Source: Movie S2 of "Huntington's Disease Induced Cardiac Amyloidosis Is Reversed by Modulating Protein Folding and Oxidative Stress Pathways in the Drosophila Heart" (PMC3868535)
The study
The authors use the heart driver Hand-Gal4 to express GFP-tagged Huntingtin fragments with polyglutamine repeats of different lengths in Drosophila hearts. They test how heart function and structure respond, and whether altering protein folding or oxidative stress pathways makes a difference.

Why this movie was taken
It compares two beating hearts from 3-week-old adult flies in opened, semi-intact preparations. Top: Hand > PolyQ-72, a repeat length in the disease range. Bottom: PolyQ-72 plus over-expression (OE) of UNC-45, a myosin chaperone, and SOD, an antioxidant enzyme. There is no heart without PolyQ-72. Images are greyscale views from a high-speed camera; no fluorescent marker is shown. Labels mark the conical chamber (CC, left) and the third abdominal segment (right) of the heart tube. Scale bars 100 µm. The caption gives 16 s at 120–150 frames per second; no clock is printed, and the file has fewer frames than that rate implies, so exact frame timing is unsure.

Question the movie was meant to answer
How do heart width, wall movement and beating rhythm compare between the two genotypes?

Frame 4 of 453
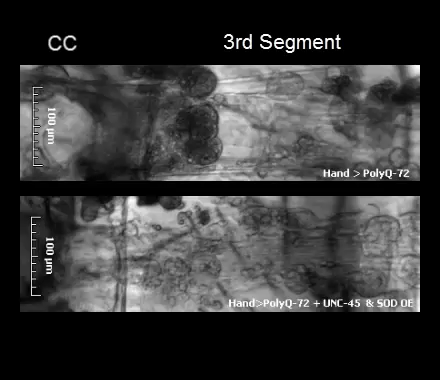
Each panel shows a fly heart, a contractile tube running along the dorsal abdomen with a wide conical chamber at its anterior end. Its wall is a single layer of cardiomyocytes whose myofibrils squeeze the lumen and, in the intact fly, drive hemolymph forward. The beat is myogenic, so a heart can keep beating in an opened preparation without input from the brain. Alary muscles suspend the tube, and nephrocyte-like pericardial cells flank it.

Hand-Gal4 drives PolyQ-72 in cardiomyocytes and pericardial cells. Expanded polyglutamine tends to misfold and aggregate, which could burden the chaperones that myosin needs and raise oxidative stress. The lower heart tests both routes together: extra UNC-45 to help fold myosin, and SOD to remove superoxide. Their separate contributions cannot be told apart here.

In this frame the tissue around both hearts is intact enough to show fine lengthwise fibres, probably heart-associated muscle, and rounded granular cells, probably pericardial cells or fat body, beside and over the tube. These cells obscure the walls, especially in the PolyQ-72 heart, so I would not yet call either heart dilated. One instant cannot separate diastole from systole or reveal rhythm, and transmitted light does not show the GFP-tagged aggregates.

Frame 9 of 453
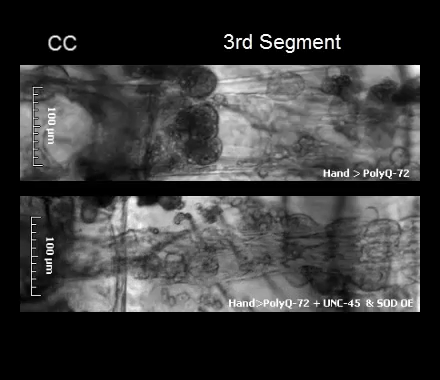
The heart with added UNC-45 and SOD goes into systole, its cardiomyocytes pulling the two walls toward the midline. The third segment narrows first, and the region next to the conical chamber follows a frame or two later, so the contraction travels from posterior to anterior, the direction that would push hemolymph toward the head. In fly hearts generally, such a wave is electrical excitation passing between coupled cardiomyocytes, with calcium then letting myosin pull on actin. The strong inward movement shows that enough working myosin is assembled here, which fits chaperone support but cannot prove it.

The rounded cells beside the tube ride inward with the wall, so many are probably attached pericardial cells rather than loose fat body.

The PolyQ-72 heart shows almost no wall movement. It may be resting between beats or contracting weakly; so short an interval cannot tell these apart, and its covering cells hide part of the wall.

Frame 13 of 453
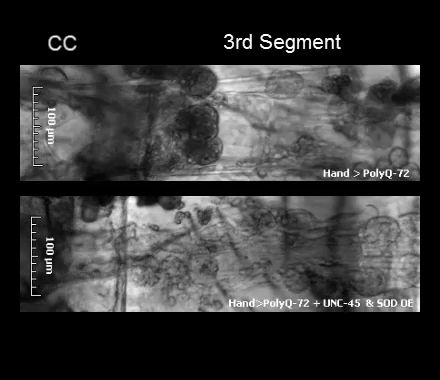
The heart with added UNC-45 and SOD now relaxes into diastole. Its walls and attached cells move back out from the midline over about four frames. The third segment has clearly widened by mid-interval, while the cells nearer the conical chamber keep moving outward to the end, so relaxation seems to follow the same posterior-to-anterior order as contraction. In fly cardiomyocytes generally, calcium is pumped back into the sarcoplasmic reticulum, myosin lets go of actin, and the stretched matrix and alary muscles help pull the tube open for refilling. Prompt reopening shows that this muscle can release as well as contract, although one cycle says nothing about rhythm.

The PolyQ-72 heart rests until frame 12, then its conical chamber contracts. By frame 13 the margin of the pale area, probably the lumen seen between covering tissue, has swung sharply toward the midline, and a fold starts to cross it. The third segment does not move with it. Either excitation has not reached the posterior cardiomyocytes or they are pulling too weakly to show, so this beat stays local for now.

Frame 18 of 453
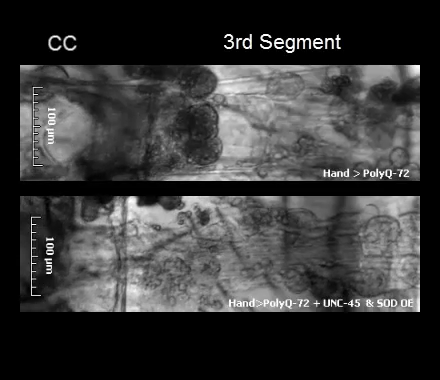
The conical chamber of the PolyQ-72 heart reaches full contraction at frame 14 and then relaxes. Its pale area is smallest there and crossed by a fold. Over the next three or four frames the margins spread and the fold fades, until the area regains the outline it had before the beat. The quick squeeze and slower reopening fit systole followed by diastole, so these anterior cardiomyocytes can both contract and release. The third segment and its attached cells stay in place throughout, although the chamber beside them has just beaten. That could be a failure of excitation to spread backward or a failure of the posterior muscle to make force, as poorly folded myosin might cause; one beat cannot separate these.

The heart with added UNC-45 and SOD rests in diastole. Its third segment holds its width, while the margins beside the conical chamber still shift a little before settling, which supports the anterior end relaxing last.

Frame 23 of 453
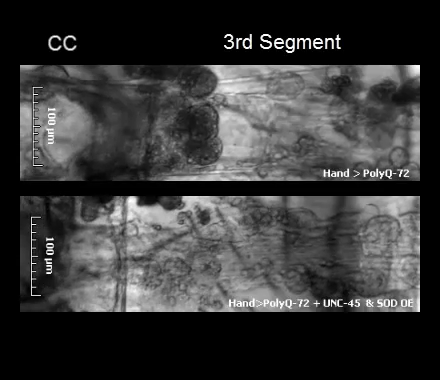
Both hearts are now nearly still, so this interval is a pause between beats. In the PolyQ-72 heart, the pale area at the conical chamber keeps the outline it had before its contraction, with only slight edge changes, and the third segment and its attached cells hardly shift. Its chamber muscle has therefore returned to its resting length and is probably in diastole, which argues against a slow or incomplete release after this beat. The third segment has not contracted in any frame so far.

The heart with added UNC-45 and SOD stays wide, with only small shifts among the cells over the tube near the conical chamber and no coordinated inward wave. Its cardiomyocytes are probably between excitations, their walls held open by matrix and alary muscles. Without a second beat, neither rhythm can be judged.

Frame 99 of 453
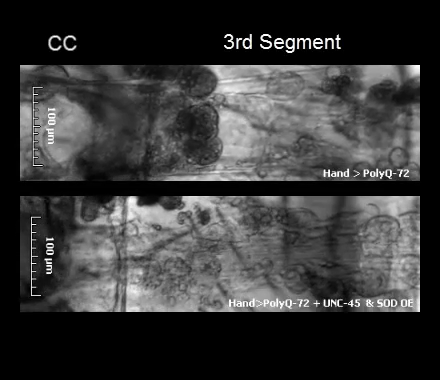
The PolyQ-72 heart now shows its two ends beating apart. Its conical chamber contracts five times (about frames 30, 46, 61, 76 and 92), every 15–16 frames, each time folding its pale area and reopening it within about five frames. The third segment contracts only once, from about 36 to 45. Both its walls and attached cells draw inward then, the upper wall by about 6 µm, so its muscle clearly has working myosin. That contraction starts midway between two chamber beats, and the next chamber beat still comes on time. On the other beats the posterior wall moves less than about 1 µm. A full contraction or none suggests that excitation is not reaching the posterior cardiomyocytes, more than that they pull weakly; the two ends may even be paced separately.

The heart with added UNC-45 and SOD sends four strong waves (starting near frames 24, 43, 62 and 81), so one every 19 frames or so. Each time the third segment narrows first and the region beside the conical chamber follows one to two frames later. This constant order supports conduction through coupled muscle.

Both hearts return to the same resting shapes, so neither visibly dilates or loses its relaxation.

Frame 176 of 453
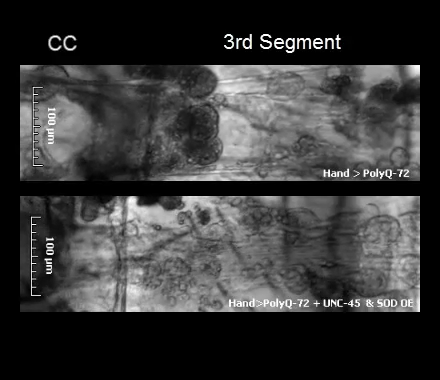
The third segment of the PolyQ-72 heart contracts once, from about frame 101 to 113, and then stays silent. It begins about five frames before the conical chamber beats at 106–110 and is still drawn in while the chamber reopens. It is held for about 12 frames, longer than its contraction near frame 40 and about twice as long as the third-segment contractions of the heart below, which could reflect slow calcium clearance or slow myosin release. The chamber then beats alone at about 123, 138, 153 and 169 without changing its pace. Four beats in a row without a posterior response point to failed conduction or separate pacemakers; adult fly hearts can be paced from either end.

The heart with added UNC-45 and SOD conducts four more waves from posterior to anterior. The third segment narrows first, while the muscle beside the conical chamber is still open; the anterior wall follows within two frames and stays drawn in while the third segment reopens. The two regions overlap for most of systole, so the short lag gives direction to the squeeze without separating it into two steps. The tube then rests for about as long as the beat lasted.

Both hearts keep their resting shapes, so these beats caused no visible dilation.

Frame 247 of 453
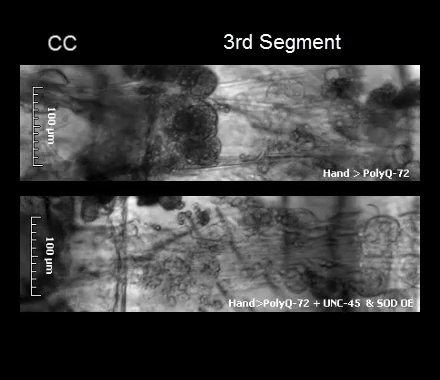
The PolyQ-72 third segment contracts twice, after about 105 frames of rest. The first contraction (about 219–228) begins some four frames after the conical chamber has beaten; the second, in progress at frame 247, begins at 244, about two frames before the chamber does. Both walls and their attached cells draw toward the midline each time. The chamber meanwhile folds fully at about 184, 200, 216, 232 and 247, its usual 15–16 frames apart, so the beat that follows the second posterior contraction was due anyway and need not have been triggered by it. With no fixed order between the ends, these cardiomyocytes look only loosely coupled: either excitation crosses the tube intermittently, in either direction, or each end has its own pacemaker. The posterior muscle still has working myosin, since both contractions are full-sized.

The heart with added UNC-45 and SOD makes four waves over the same interval, 19–20 frames apart. Its third segment always narrows first, the region beside the chamber stays drawn in as the third segment reopens, and the whole tube then rests at its earlier width. This repeated cycle shows steady conduction and relaxation.

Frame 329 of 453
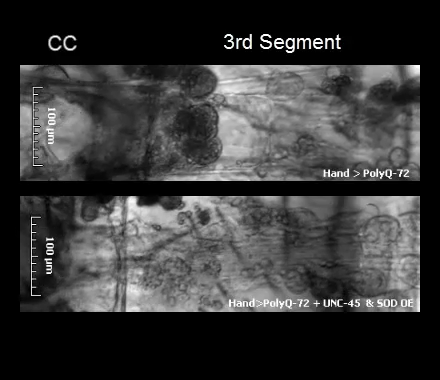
The PolyQ-72 third segment relaxes by about frame 253 and contracts only once more, from about 281 to 292. This contraction starts just after the conical chamber has begun a beat, lasts about 11 frames, and keeps the walls and attached cells drawn in while the chamber has already reopened. The same muscle that made this strong, long contraction is silent on the other chamber beats, so missing excitation is more likely than constant weakness. The chamber itself folds at about 263, 279, 295, 311 and 326, every 15–16 frames, with the pale area open between and reopening again at 329. An anterior pacemaker therefore probably fires steadily, while its excitation often fails to spread or the posterior muscle follows a separate, irregular source.

Over the same interval, the heart with added UNC-45 and SOD makes four full waves. In the last, the third segment is drawn in by 315, the region beside the chamber is still narrowed at 319 as the third segment reopens, and the whole tube has reopened by about 322 and rests. Resting widths are unchanged in both hearts.

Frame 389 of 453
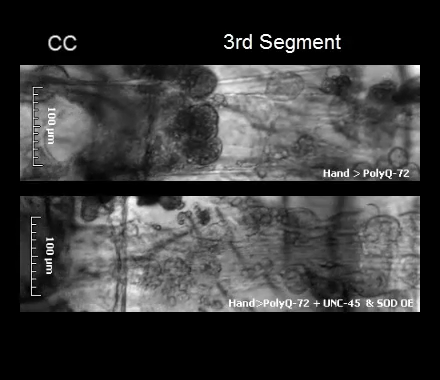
The PolyQ-72 heart keeps its pace but never spreads its beat visibly here. Its chamber contracts at about frames 341, 356, 371 and 386, folding each time and staying open in between, while the third segment and its attached cells barely move on any of them. The four beats are about 15 frames apart, as before, so the pacemaker cells driving the chamber fire steadily. Since this posterior muscle made a full contraction earlier, its silence through four chamber beats is more likely a failure of excitation to reach it than a lack of force.

The heart with added UNC-45 and SOD makes three waves over the same interval, 19–20 frames apart. In the last, its third segment is drawn in by 372, its anterior region by about 374, and both have reopened by 382, with the third segment relaxing first. At 389 the whole tube is still at rest. Its beats are slower than the PolyQ-72 chamber's, so the clearer difference is not rate but coordinated wall movement along the tube. Neither heart's resting width has visibly changed.

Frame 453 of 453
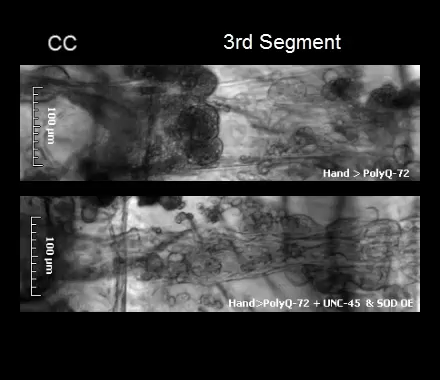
The posterior muscle of the PolyQ-72 heart contracts twice in this interval, after about 105 frames of rest. From about 397 to 407 its walls draw in, starting some two frames before the conical chamber folds near 400. From 447 they draw in again, this time two to three frames after the chamber starts its beat at 444, and they stay drawn in through 453. The chamber beats between, at about 415 and 430, bring no posterior contraction. So the third segment leads once and follows once, while the chamber holds its 14–15-frame pace. Either excitation crosses the tube intermittently and in either direction, or the two ends are paced separately. Either way, this heart's posterior cardiomyocytes can pull fully, making intermittent activation more likely than constant weakness.

The heart with added UNC-45 and SOD starts four waves (near 391, 411, 431 and 450), always in the same order. In the third it reopens its third segment by about 438 and its anterior region by about 441. It rests until about 449, narrows posteriorly by 451 and anteriorly by 453, matching its shape at 434. Its advantage here is coordination, not a faster beat; covering cells still prevent a fair width comparison.

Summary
The fly heart is a myogenic tube. Coupled cardiomyocytes pass on excitation, and their myosin narrows the lumen to drive hemolymph forward. The heart with added UNC-45 and SOD sent 24 waves from the third segment to the conical chamber (first seen at frames 5–9), then relaxed and rested wide after each completed beat (frames 18 and 329). Its beats came 18–20 frames apart, and the chamber end always followed the third segment by one to two frames.

The PolyQ-72 chamber contracted 29 times, every 15.4 frames on average and nearly as regularly. Its third segment contracted only seven times, starting near frames 36, 101, 219, 244, 281, 397 and 447, so the gaps ran from about 25 to 118 frames. Sometimes it led the nearest chamber beat and sometimes it followed. Each contraction was full-sized, and the wall stayed nearly still on the other chamber beats. Neither heart's resting shape changed visibly. If the file plays near 30 frames per second, which roughly fits the 16 s in the caption, the cycles last about 0.65 s in the heart with UNC-45 and SOD and 0.5 s in the PolyQ-72 chamber.

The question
The movie answers this for wall movement and rhythm. The heart with UNC-45 and SOD draws both walls inward along the whole tube on every beat (compare frames 329 and 453). The PolyQ-72 third segment does so only now and then (still at 99 and 329, contracted at 40, 107, 285 and 453). Rhythm depends on where it is read: the PolyQ-72 chamber is steady and somewhat faster, but its third segment is strongly irregular, with pauses of up to about 4 s.

In the paper's companion movie, a PolyQ-25 heart beats at both places together, one for one, and another PolyQ-72 heart is irregular at both. The heart with UNC-45 and SOD therefore resembles the control in its coordination.

Width cannot be compared fairly because cells hide the PolyQ-72 walls. One heart per genotype cannot establish rescue, or separate UNC-45 from SOD.

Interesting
First, the PolyQ-72 posterior muscle contracts fully or not at all. A muscle short of working myosin should pull weakly on every beat, so failed excitation fits better than lost force. I am confident of the pattern, less of the cause, which could be poor coupling, blocked conduction or failed calcium release. Simultaneous voltage and calcium imaging in both regions would separate these.

Second, the third segment has no fixed place in the chamber's cycle, and its contractions do not visibly reset the chamber's pace. Two pacemakers may run independently, much as atria and ventricles do in human heart block. Confidence is moderate, since some posterior contractions began within two to three frames of a chamber beat and seven events are few. Cutting the tube between the regions would test whether each end keeps its own rhythm.

Third, the PolyQ-72 third segment holds each completed contraction for about 8–12 frames, against about 6 in the heart with UNC-45 and SOD. Knocking down UNC-45 in the fly heart also lengthens systole and brings arrhythmia and pauses [PMC3143160], so a burdened myosin chaperone is a plausible cause; slow calcium clearance is another. Confidence in the cause is low. Recording many hearts, with each transgene alone and without PolyQ-72, would test this.

